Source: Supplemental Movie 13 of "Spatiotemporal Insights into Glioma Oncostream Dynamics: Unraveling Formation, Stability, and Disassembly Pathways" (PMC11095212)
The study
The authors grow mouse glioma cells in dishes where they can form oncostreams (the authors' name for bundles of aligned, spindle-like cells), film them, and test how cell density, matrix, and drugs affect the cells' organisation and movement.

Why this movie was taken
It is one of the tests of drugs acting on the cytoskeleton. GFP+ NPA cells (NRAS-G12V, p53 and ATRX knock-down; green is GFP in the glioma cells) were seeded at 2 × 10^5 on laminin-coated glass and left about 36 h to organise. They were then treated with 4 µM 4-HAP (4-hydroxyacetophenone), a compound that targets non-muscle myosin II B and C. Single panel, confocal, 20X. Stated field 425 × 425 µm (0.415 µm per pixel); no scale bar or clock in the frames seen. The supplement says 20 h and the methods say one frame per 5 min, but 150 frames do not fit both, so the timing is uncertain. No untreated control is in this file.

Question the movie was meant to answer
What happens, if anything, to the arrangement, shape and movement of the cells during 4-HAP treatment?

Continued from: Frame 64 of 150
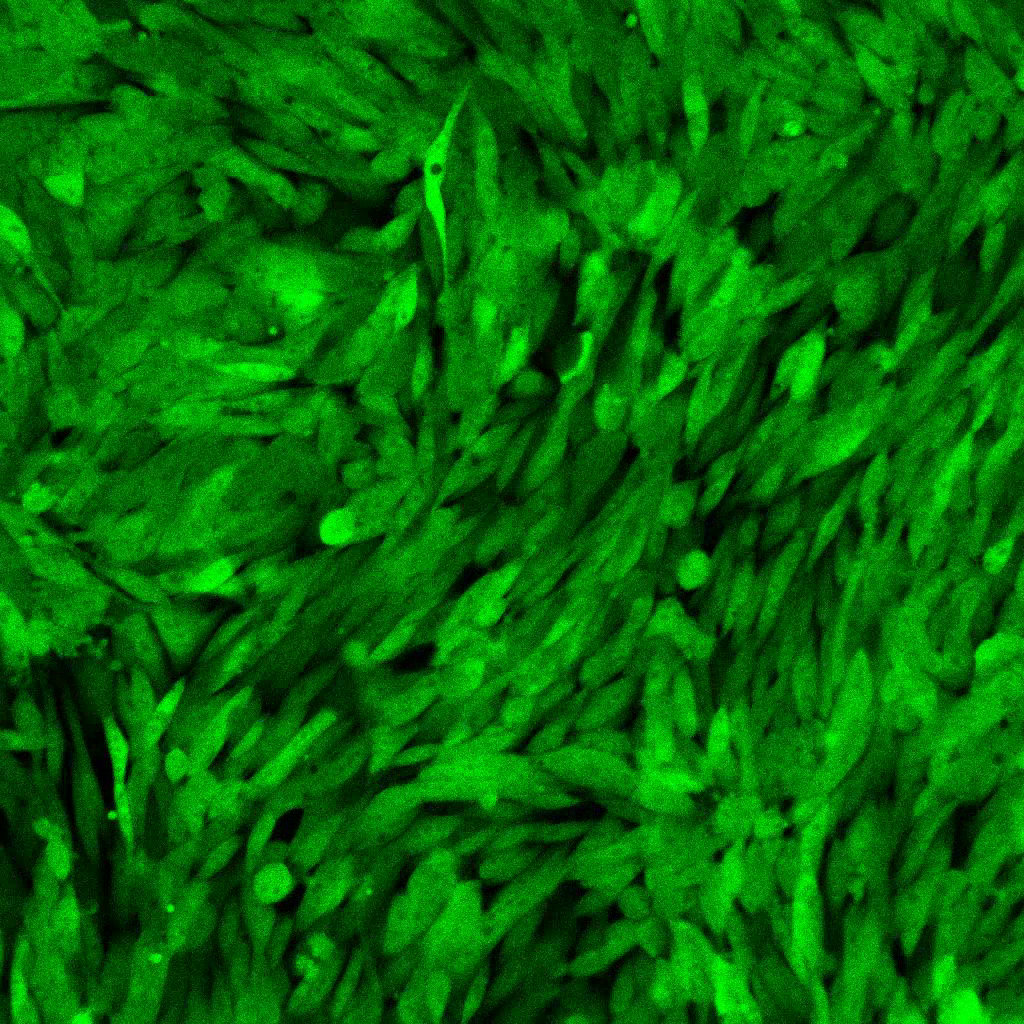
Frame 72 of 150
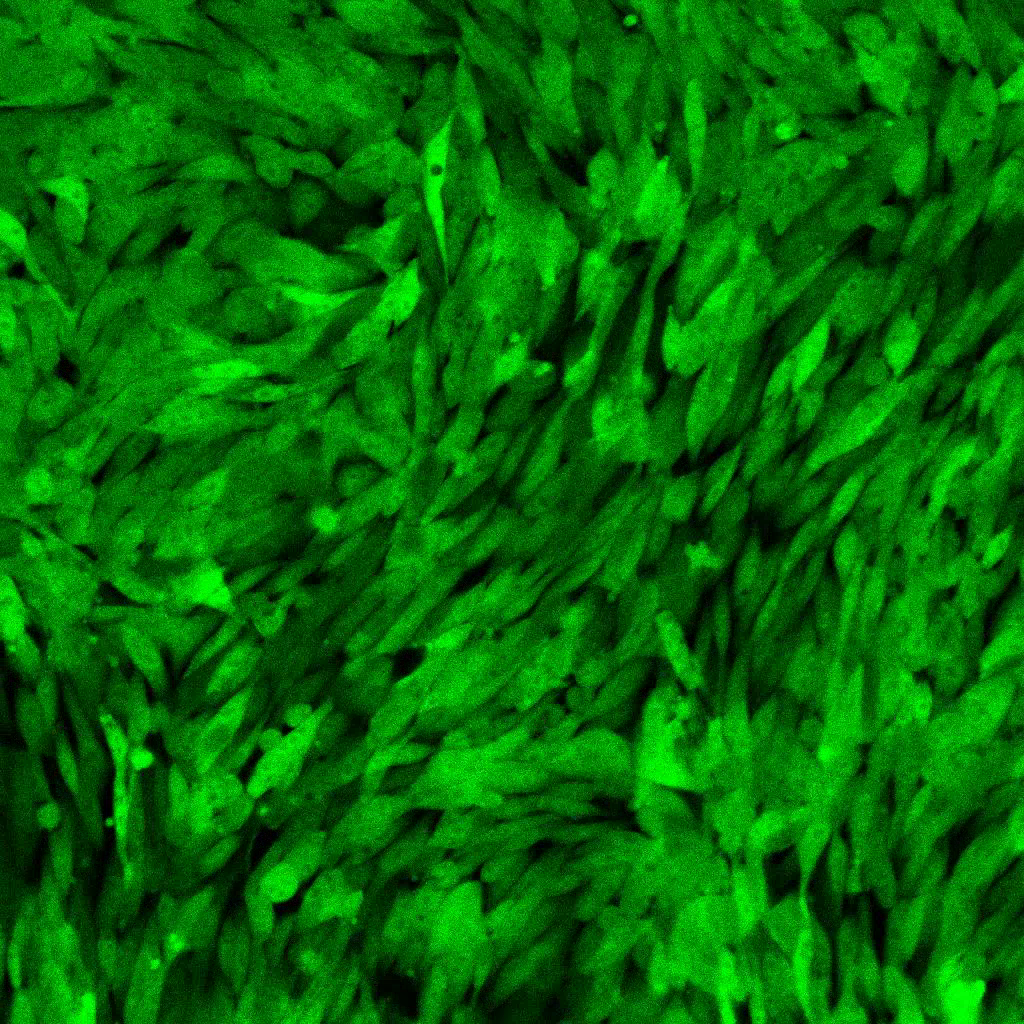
The oncostream holds its axis while its rounded cells meet different fates, so rounding here is no reliable sign of mitosis. Within the band, the recently rounded cell shrinks quickly about midway through the interval and splits into two unequal bodies, which draw together into one small, lobed body. It is probably dying, although a failed or out-of-plane division could look similar. The compact cell by the swirl also shrinks without visibly dividing, which weakens mitotic delay and favours death or detachment. In contrast, the large oval cell near the lower gap draws out again, apparently respreading.

At the band's upper edge, a cell stretches a long, thin process along the band's axis beside a gap, so extension continues. The hooked crescent keeps lining its gap, then shortens late in the interval as the gap narrows.

Cells partly refill the large gap below the swirl, while another opens near the opposite lower flank. Local motility therefore persists, but without a control, neither the deaths nor the gaps can be attributed to 4-HAP.

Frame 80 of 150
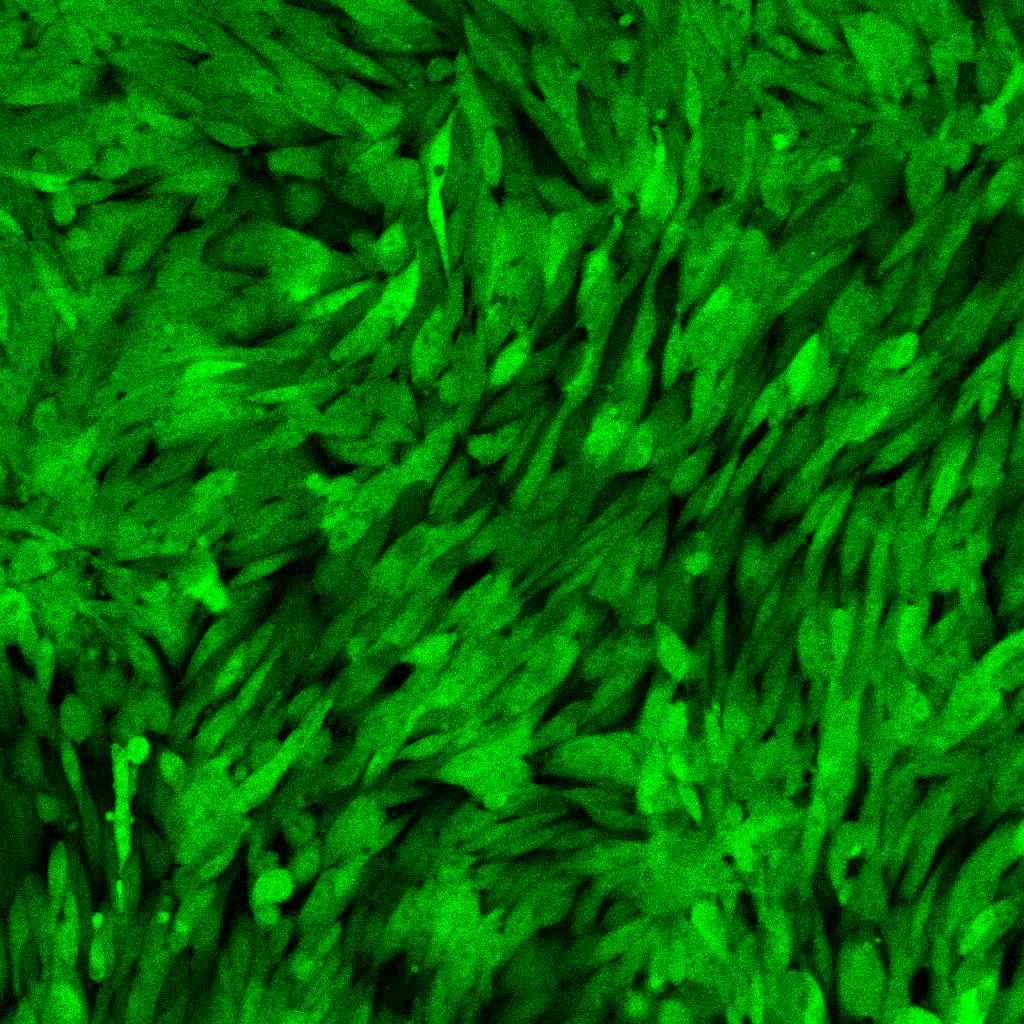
The oncostream holds its axis while one cell beside it dies and others stretch, round and repair gaps. The shrunken compact cell by the swirl breaks up early in the interval into blebs and beads that soon vanish, so its long rounding ended in death and not mitosis. Cells beside it withdraw abruptly at about the same time, leaving a ragged gap that neighbours mostly fill by the end.

On the lower flank, a cell trailing a thin process becomes a thick, straight column along its neighbours' axis, and the process is gone late in the interval. It was probably retracted or pulled into the body, which takes working contractility, as neighbours close the gap beside it. Next to it, a cell curls around a small hole and stays ring-shaped. Nearby, a broad bright cell is replaced by narrower tapered bodies, through splitting, retraction or overlap.

The lobed body within the band stays small and does not respread, which supports death or detachment. Near the band's lower end, a slender bright cell becomes beaded, consistent with death or partial retraction. The large oval cell there rounds again, so its respreading was only temporary.

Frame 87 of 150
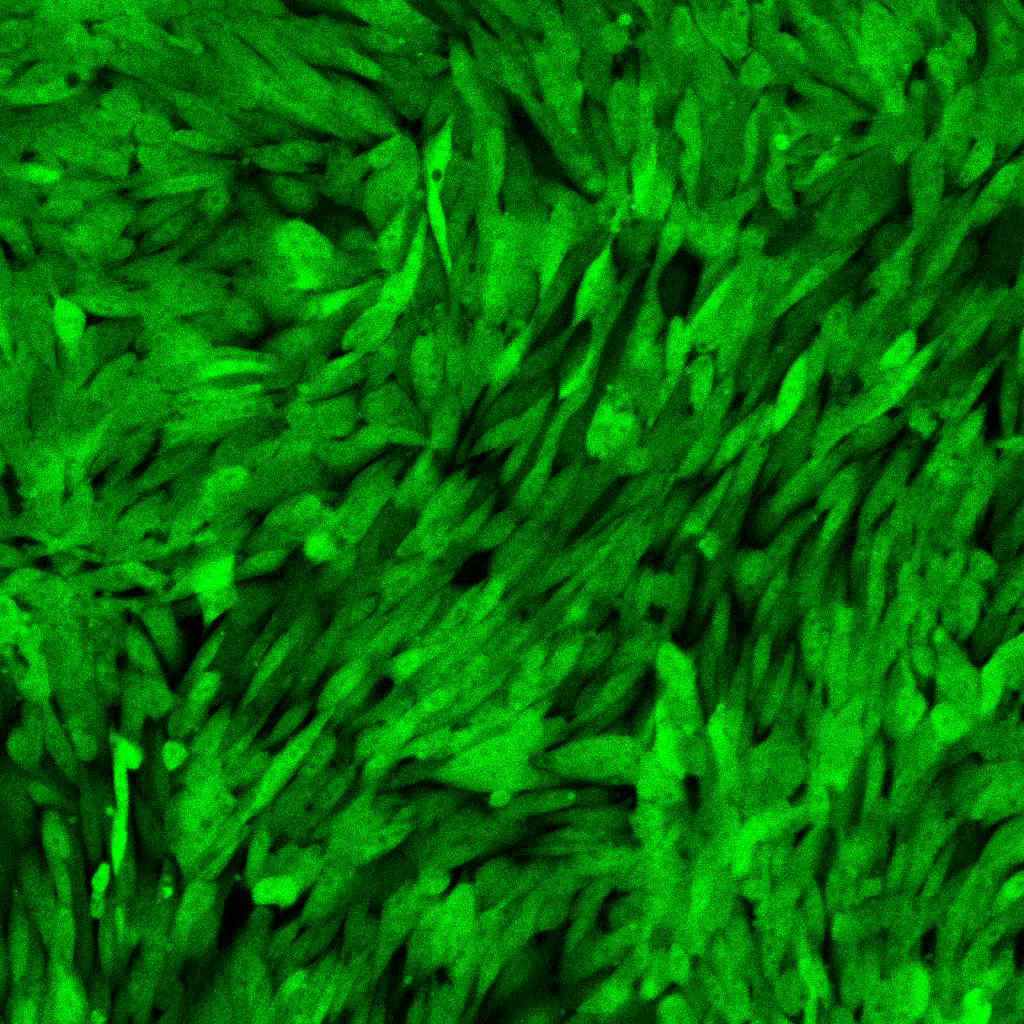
The oncostream keeps its axis while one of its spindles dies abruptly and others round up, respread and elongate. Far along the band, a smooth spindle draws in within a frame, leaving a dark trail, and then breaks into a ring of blebs that fade over the next few frames. This is blebbing death, and the space beside it stays partly open at the end.

Near the band's lower end, the slender beaded cell takes in its lumps early and becomes a smooth, tapered column, while the small round cell beside it presses against its top. Its beading was therefore probably partial retraction that it survived. The large oval cell nearby flattens again into a blocky body. Within the band, a bright teardrop narrows into a spindle along its neighbours' axis.

Beside the swirl, a ragged cell draws into a compact round body late in the interval, and a broad cell at the band's upper flank rounds early and stays round, with no visible division. Beside it, neighbours widen a slit into an oval gap, probably under tension. On the lower flank, the ring-shaped cell's hole closes. The small lobed body in the band separates into two small pieces without respreading, still consistent with death.

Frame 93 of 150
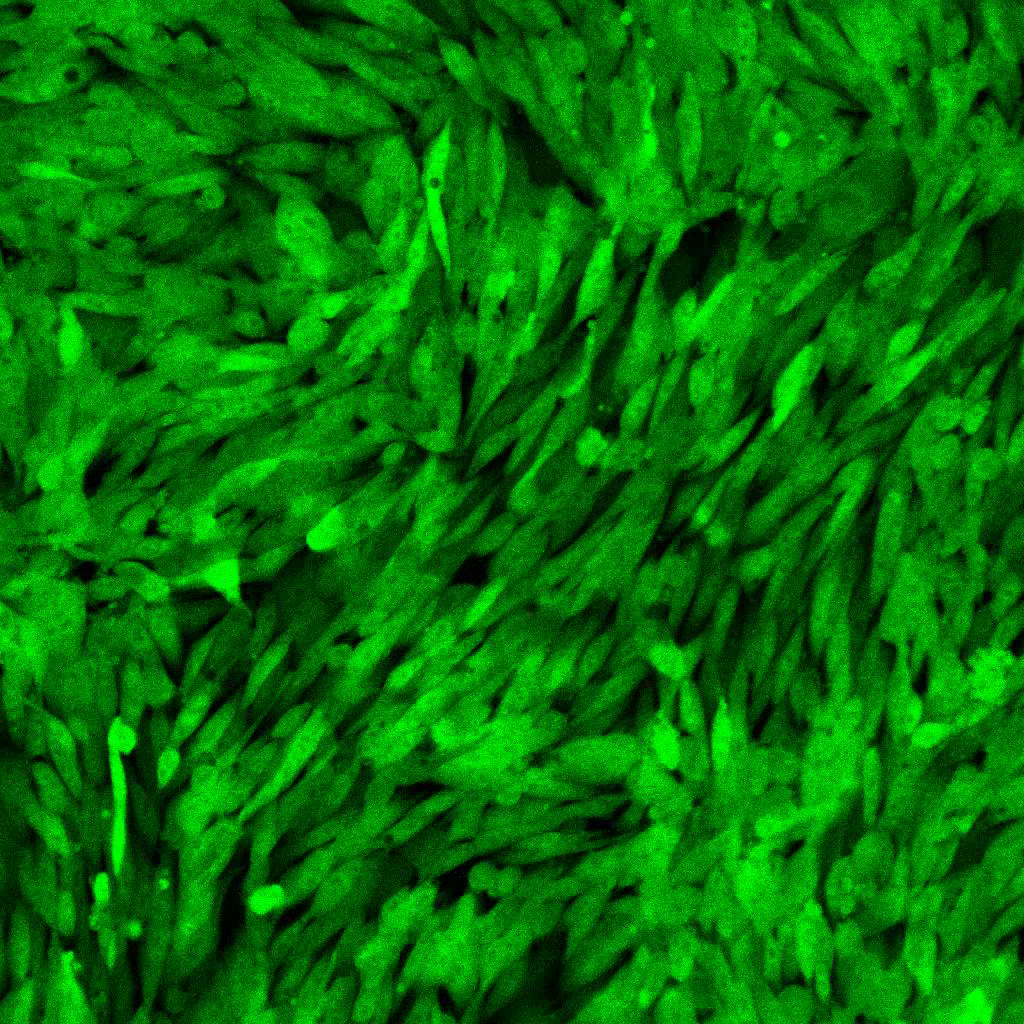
The oncostream keeps its axis while two flanking cells break from their rounded or smooth forms, at least one of them probably dying. The cell that had rounded at the band's upper flank becomes coarsely lobed, then gives way midway through the interval to a small bright body with a spindle appearing beside it. Death, division or separation of overlapping cells could each explain this. Late on, a broad bright cell on the opposite flank turns from smooth to knobbly within a frame, probably blebbing as its cortex detaches from the membrane. Toxicity, light damage and ordinary turnover remain possible causes.

The thick column on the lower flank narrows quickly to a small head on a thin stalk, probably retracting while still anchored. The blocky cell beside the lower gap rounds again, whereas the rounded cell beside the swirl lengthens into a club. The two small pieces within the band stay side by side and shift along the shared axis without respreading.

Near the lobed cell, the oval gap widens, while neighbours largely close the triangular gap below the swirl.

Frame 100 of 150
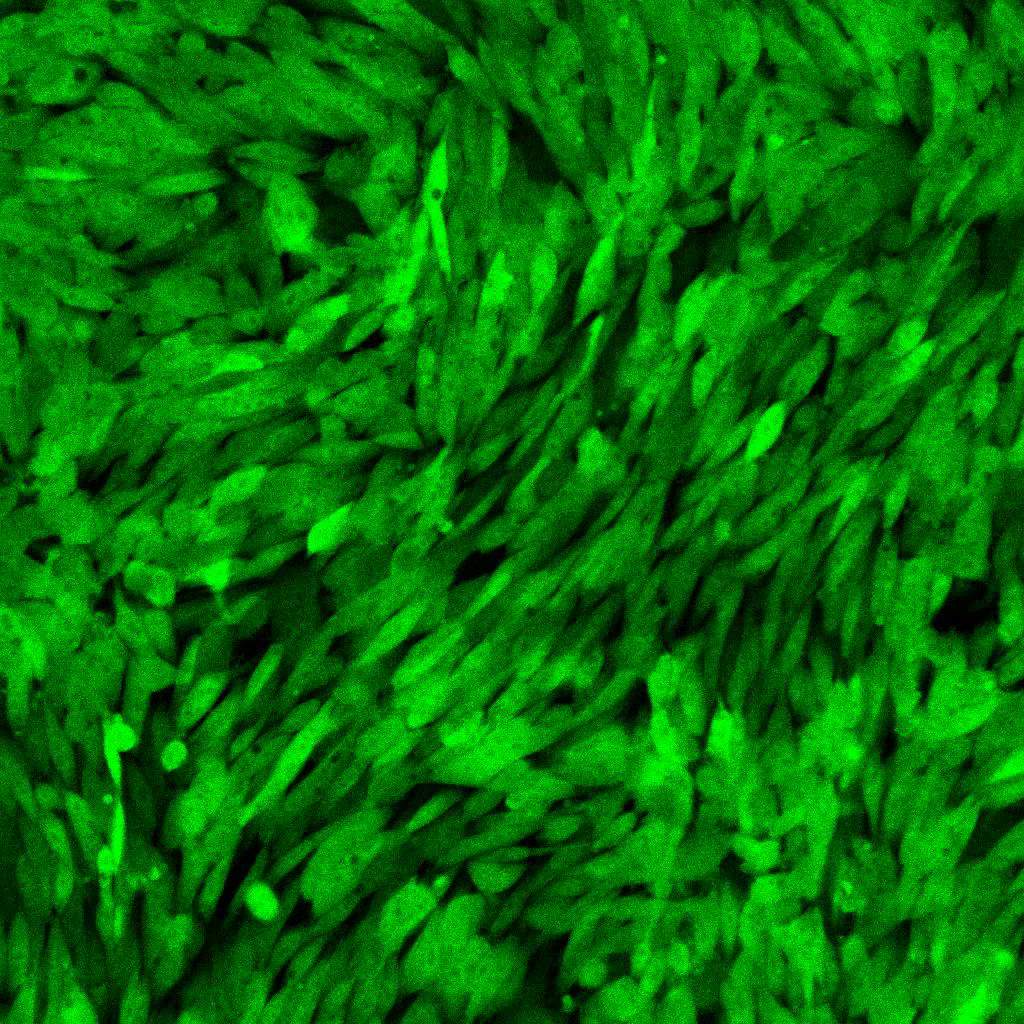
The oncostream keeps its axis while a flanking cell dies and its surroundings repair unevenly. On the lower flank, the knobbly cell quickly splits into a cluster of lobes, then shrinks to beads and disappears, strongly supporting the blebbing-death reading. As it breaks up, a gap opens beside it within about two frames and persists, probably because neighbours recoiled, while a broad cell spreads where the fragments lay. By contrast, cells at the band's upper edge fill the oval gap.

Within the band, a bright spindle moves about 22 µm toward the band's lower end, roughly two-thirds of its own length, while shortening from about 35 to 26 µm, as if its rear were drawn in. So at least this cell migrates along the stream under 4-HAP.

The cell on the thin stalk rounds midway, then elongates again without dividing. Near the lower gap, the blocky cell becomes a smooth ball and a slender neighbour rounds too. The paired pieces within the band fade, favouring death or loss from the plane. At the upper flank, a smooth angular cell now occupies the small bright body's place, so recovery or replacement is possible.

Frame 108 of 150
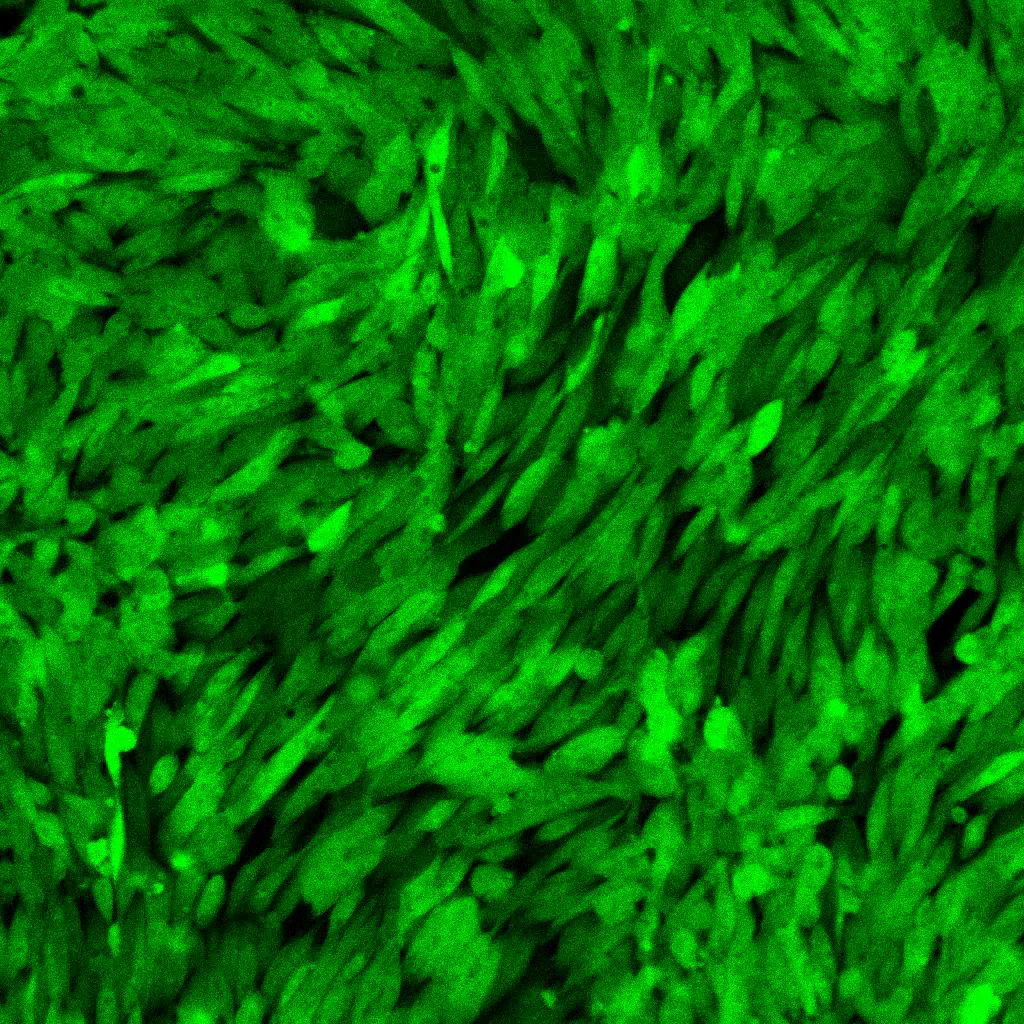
The oncostream keeps its axis while cells on its lower flank rearrange around the persistent gap left after the blebbing death. The gap narrows into a slit late in the interval as a broad cell on one side lengthens. A round cell appears at its edge at almost the same time, probably losing adhesion or entering mitosis. Nearby, a short column rounds into a smooth ball within about a frame, so fast shape change continues under 4-HAP; neither cell has visibly divided.

Near the band's lower end, the smooth ball vanishes abruptly early on. Detachment or death is likely; an oval cell and a bright fragment lie nearby later, but no furrow links them as daughters.

Another slit opens at the band's upper flank about midway, and the small gap within the band lengthens along the shared axis, as expected if aligned neighbours part sideways. Two bright spindles in the band barely move, so the earlier migration along the stream is not a steady common flow.

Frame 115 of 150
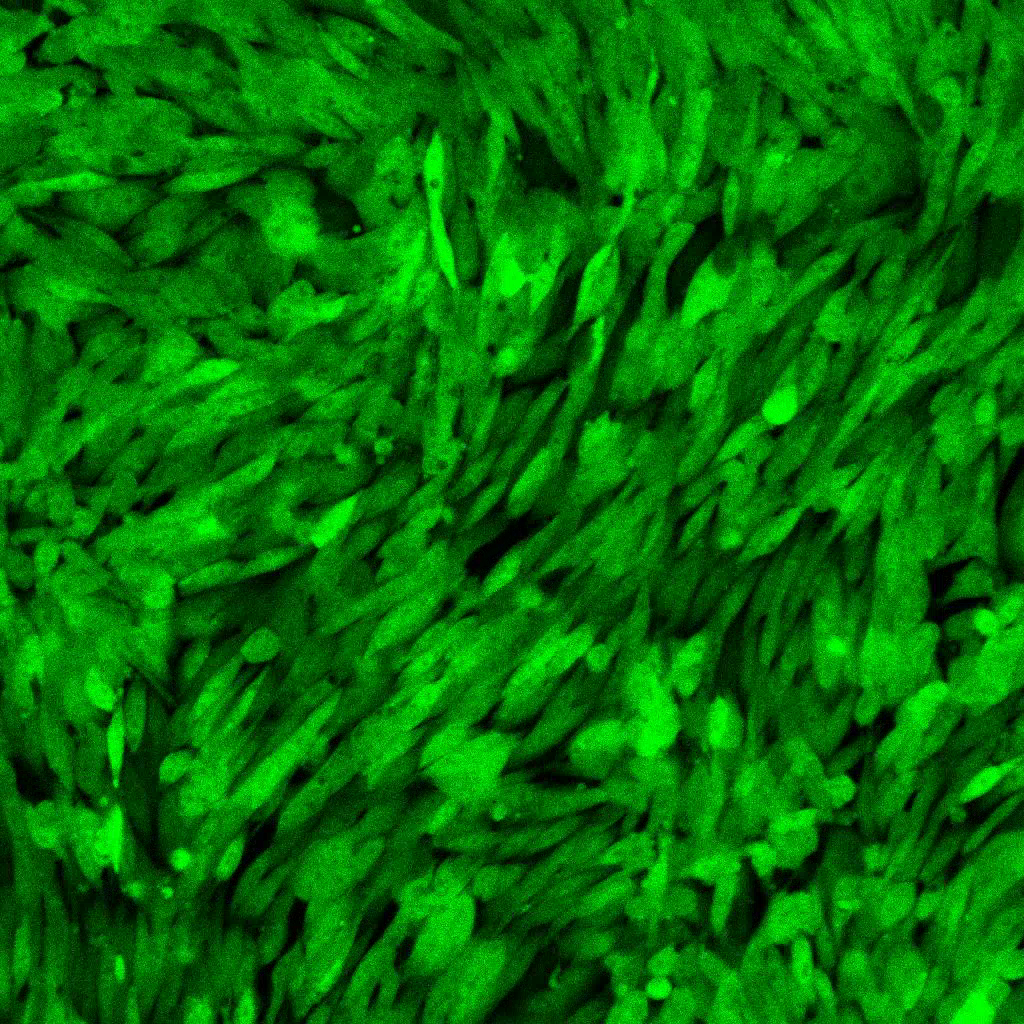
The oncostream keeps its axis while a cell near it divides and the crowded cells on its lower flank both close and create gaps. Near the swirl, a crescent-shaped cell draws in its tail, rounds for a few frames, lengthens and parts into two small round bodies. That sequence favours division over death, although small beads beside the bodies suggest blebbing and leave their survival open.

The gap left by the blebbing death breaks up about midway through the interval as a slender cell extends across it, leaving only small openings. A little way toward the band, compact cells draw in and part, opening new dark spaces; tension probably exceeds adhesion there.

The column that had become a smooth ball narrows to an oval, then settles among its neighbours without visibly dividing, favouring reversible rounding over mitosis. Within the band, a bright spindle shortens from about midway and ends as a ball with a tapered process, shifting roughly half a cell length along the shared axis. It may be entering mitosis or retracting its rear.

Protrusion, rounding and respreading thus continue under 4-HAP, with alignment lost only locally, if at all.

